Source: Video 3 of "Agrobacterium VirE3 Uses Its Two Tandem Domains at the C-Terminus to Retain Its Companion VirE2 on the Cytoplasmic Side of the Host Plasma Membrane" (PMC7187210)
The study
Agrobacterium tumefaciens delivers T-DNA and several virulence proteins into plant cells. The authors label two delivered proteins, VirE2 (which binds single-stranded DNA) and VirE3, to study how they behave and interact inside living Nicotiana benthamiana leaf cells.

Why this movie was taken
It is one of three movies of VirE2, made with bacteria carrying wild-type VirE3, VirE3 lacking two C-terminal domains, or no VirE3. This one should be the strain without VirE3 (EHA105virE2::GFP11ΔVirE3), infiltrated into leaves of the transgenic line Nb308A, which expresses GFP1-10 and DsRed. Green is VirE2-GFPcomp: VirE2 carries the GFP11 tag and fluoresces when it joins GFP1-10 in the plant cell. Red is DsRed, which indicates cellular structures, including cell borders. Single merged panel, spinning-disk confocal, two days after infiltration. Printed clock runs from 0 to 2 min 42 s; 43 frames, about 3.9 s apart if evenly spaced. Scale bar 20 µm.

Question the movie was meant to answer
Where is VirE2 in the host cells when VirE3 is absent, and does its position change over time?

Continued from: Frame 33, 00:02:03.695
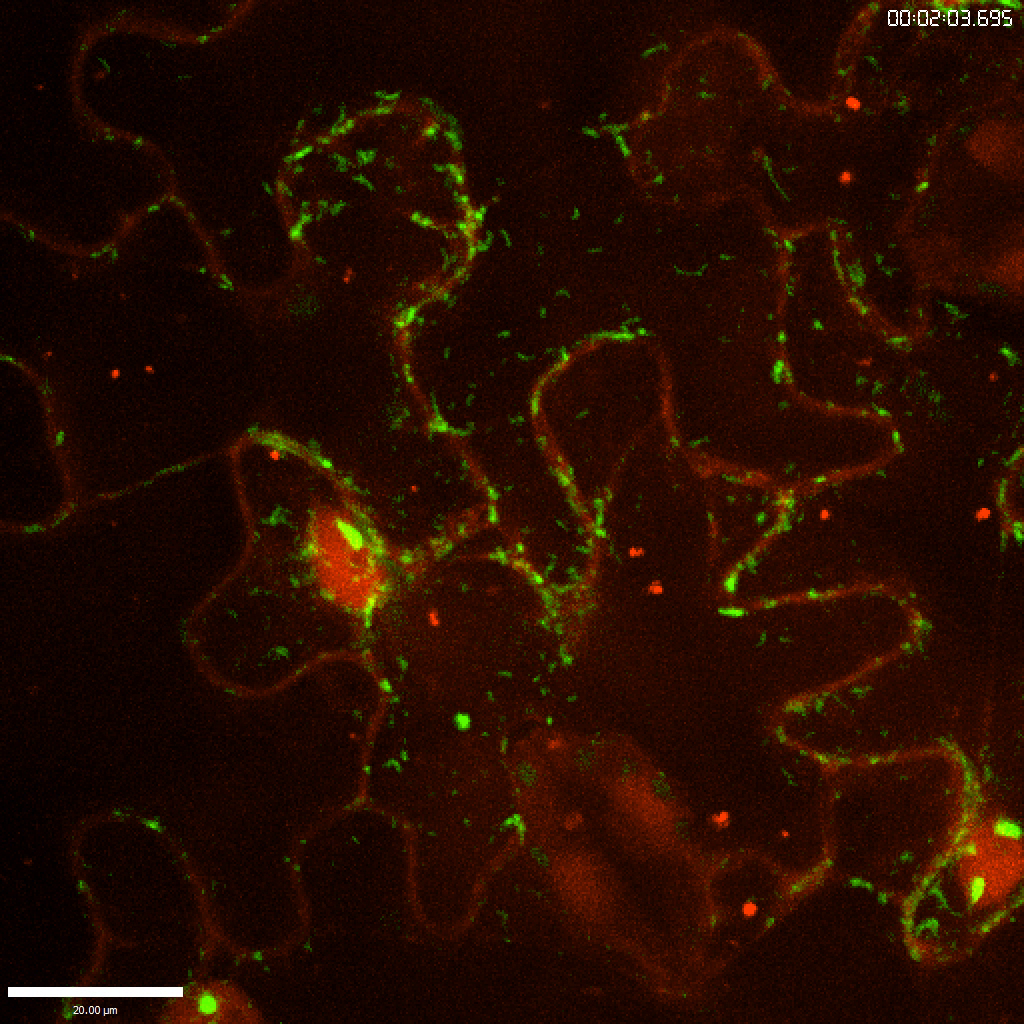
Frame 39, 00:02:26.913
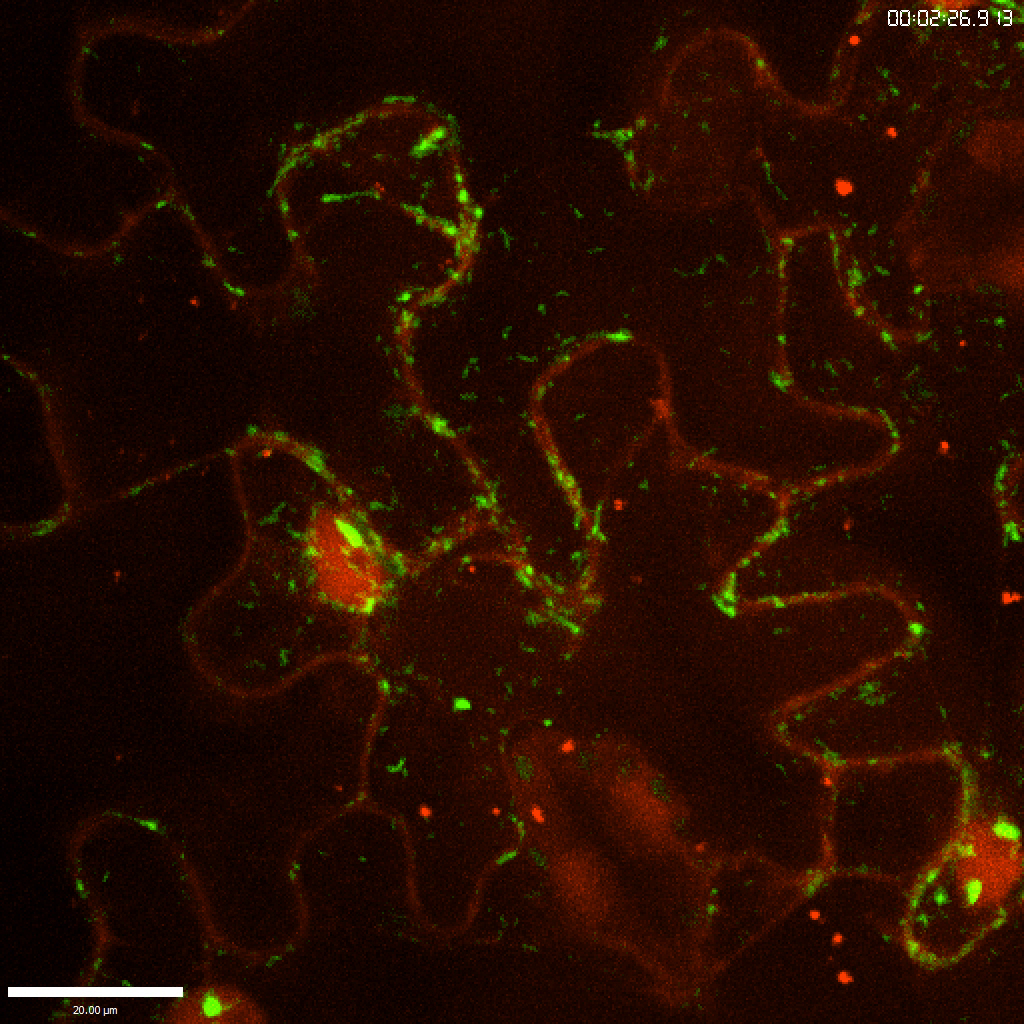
VirE2 in the upper lobe is being gathered back onto strands, the loading phase of the cycle already seen. Fragments dispersed across the lobe draw into a clump near the opposite border by about 139 s, which then stretches into a filament pointing toward the neck's strand, while a separate thick piece gathers near the lobe's top on the neck's side. Streaming along rearranging actin bundles is the likely driver, though association with ER would look similar.

In the right-hand cell, the bar I called anchored has turned and merged with VirE2 on the adjacent border, so it was only held for a time. The VirE2 body on the guard-cell border loses most of its signal, leaving thin traces and a short streak some 4 µm along that border; it has probably been dispersed along the cell edge, though part could have left the focal plane. The compact body left of the guard cells shifts about 2 µm without unfolding, confirming a loose attachment. DsRed-rich cytoplasm thickens where a thin strand meets the central lobe's border, with little VirE2, again separating VirE2 distribution from bulk cytoplasm.

Some VirE2 brightens at the central nucleus's lower rim, but the bodies at the nuclei persist with little change, and nuclear signal does not clearly rise.

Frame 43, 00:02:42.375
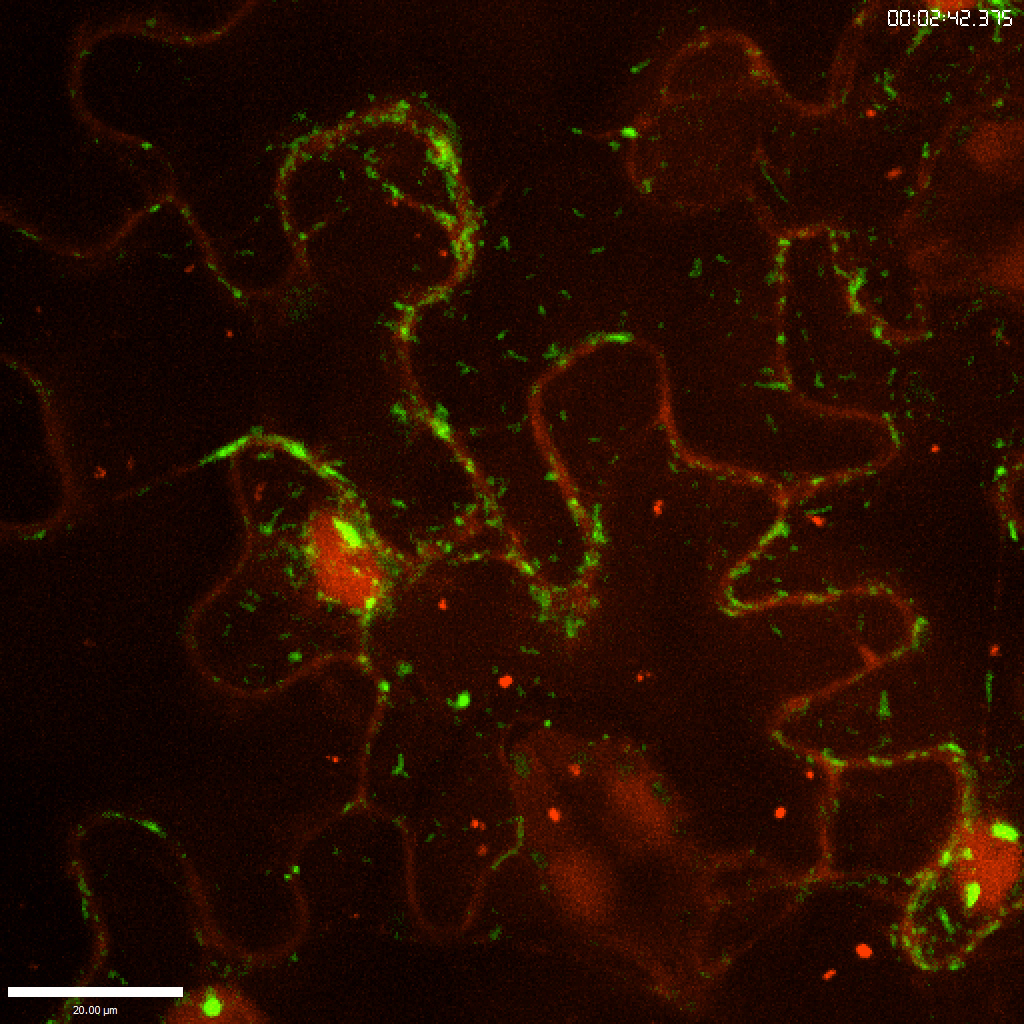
Fast transport along thin cytoplasmic strands is carrying VirE2 between parts of the cell. A VirE2 filament appears on the path left of the central nucleus at about 158 s; four seconds later a bright filament covers the junction some 8 µm nearer that nucleus. If it is the same material, it moved at about 2 µm/s, within reach of myosin-driven streaming. Another filament probably slides about 6 µm along a strand toward the right-hand nucleus.

In the upper lobe, filaments on the neck's strands break into dots while VirE2 fills the neighbouring border. Where the large body beside the guard cells began, only a thin, dim line of VirE2 now follows the border. A DsRed wedge at the central lobe shrinks and another forms on the right-hand border with little VirE2, so the cytoplasm keeps remodelling.

The bodies at the nuclei persist, and the brightening at the central nucleus's rim has faded. Without VirE3, then, most VirE2 here remains mobile in the cytoplasm, reaching nuclear surroundings without visible nuclear gain over 162 s. Slower import, or whether these bodies are intranuclear, remains unresolved.

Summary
In these pavement cells, bacterially delivered VirE2 joins a moving cytoplasm instead of staying where it entered. From the start, it lies as dots and short filaments along the cell edges, on strands and around nuclei. Streaming, probably driven by myosin on actin, repeatedly redistributes it. In the upper lobe, VirE2 gathers into a bundle by 27 s, shifts onto an arc by 39 s and disperses by 54 s. It reloads at about 66, 112 and 139–150 s, breaking up again after each. DsRed strands can outlast their VirE2, so the protein is cargo or a transient associate. Left of the central nucleus, a strand absent at the start appears between about 31 and 62 s and carries VirE2 almost at once; material there moved some 8 µm in four seconds between 158 and 162 s, if it is the same filament. Some VirE2 stays put only for a time: a filament near the guard cells bends, compacts by 124 s and drifts, and a large body on the guard-cell border shortens, splits and is reduced to a dim line by 162 s. Large bodies at the nuclei persist throughout, while VirE2 reaches the nuclear surroundings without visible net nuclear gain.

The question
The movie answers this partly. Without VirE3, most visible VirE2 is cytoplasmic, along cell edges, strands and nuclear surroundings, and it changes position within seconds; compare the upper lobe at 0, 27, 77, 124 and 162 s. Large VirE2 bodies associate stably with nuclei in all five frames, so nuclear association does not require VirE3. The central body lies within the DsRed outline at 77–162 s, which would fit import, but one optical section cannot exclude a body pressed against the nucleus. No clear nuclear gain occurs over 162 s, though import could be slower. The companion movies suggest what VirE3 changes. With wild-type VirE3, VirE2 forms larger, rounded bodies strung along the borders, and about 80% of the VirE2-bright area is still occupied 11 s later, against 57% with truncated VirE3 and 47% here; nuclei carry bright bodies in all three. This fits VirE3 holding VirE2 at the cell edge, in line with their reported interaction at the plasma membrane (PMC8639510). Each strain is one field, larger bodies overlap themselves more easily, and the strains are inferred from file numbers.

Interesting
1. VirE2 bodies stay with nuclei while neighbouring VirE2 streams away. The lower pair turned by about 60 degrees between 12 and 39 s at a constant 3 µm spacing and moved with its nucleus before one body was lost from view; the right-hand nucleus crept about 2 µm together with its bodies. They could be imported aggregates or deposits caught on the envelope. The association is fairly certain, the compartment is not. Z-stacks with a nuclear-envelope marker would locate them, and photobleaching would test exchange.

2. The filament near the guard cells bends, then becomes a compact body, while the body on the guard-cell border unravels. VirE2 is known from other work to form filaments, tied to microtubules in yeast and protoplasts (PMC3937733), and to coat single-stranded DNA, so these may be flexible assemblies coiling and loosening, though turning end-on or leaving focus would look similar. Confidence is moderate. Fast volumetric imaging, a microtubule marker and a strain lacking T-DNA would test it.

3. The upper lobe loads and empties several times at irregular intervals. Cytoplasm may recirculate the same VirE2, but focal-plane movement could contribute. Confidence is low to moderate. Photoconvertible VirE2, actin and ER markers, and latrunculin would distinguish these.

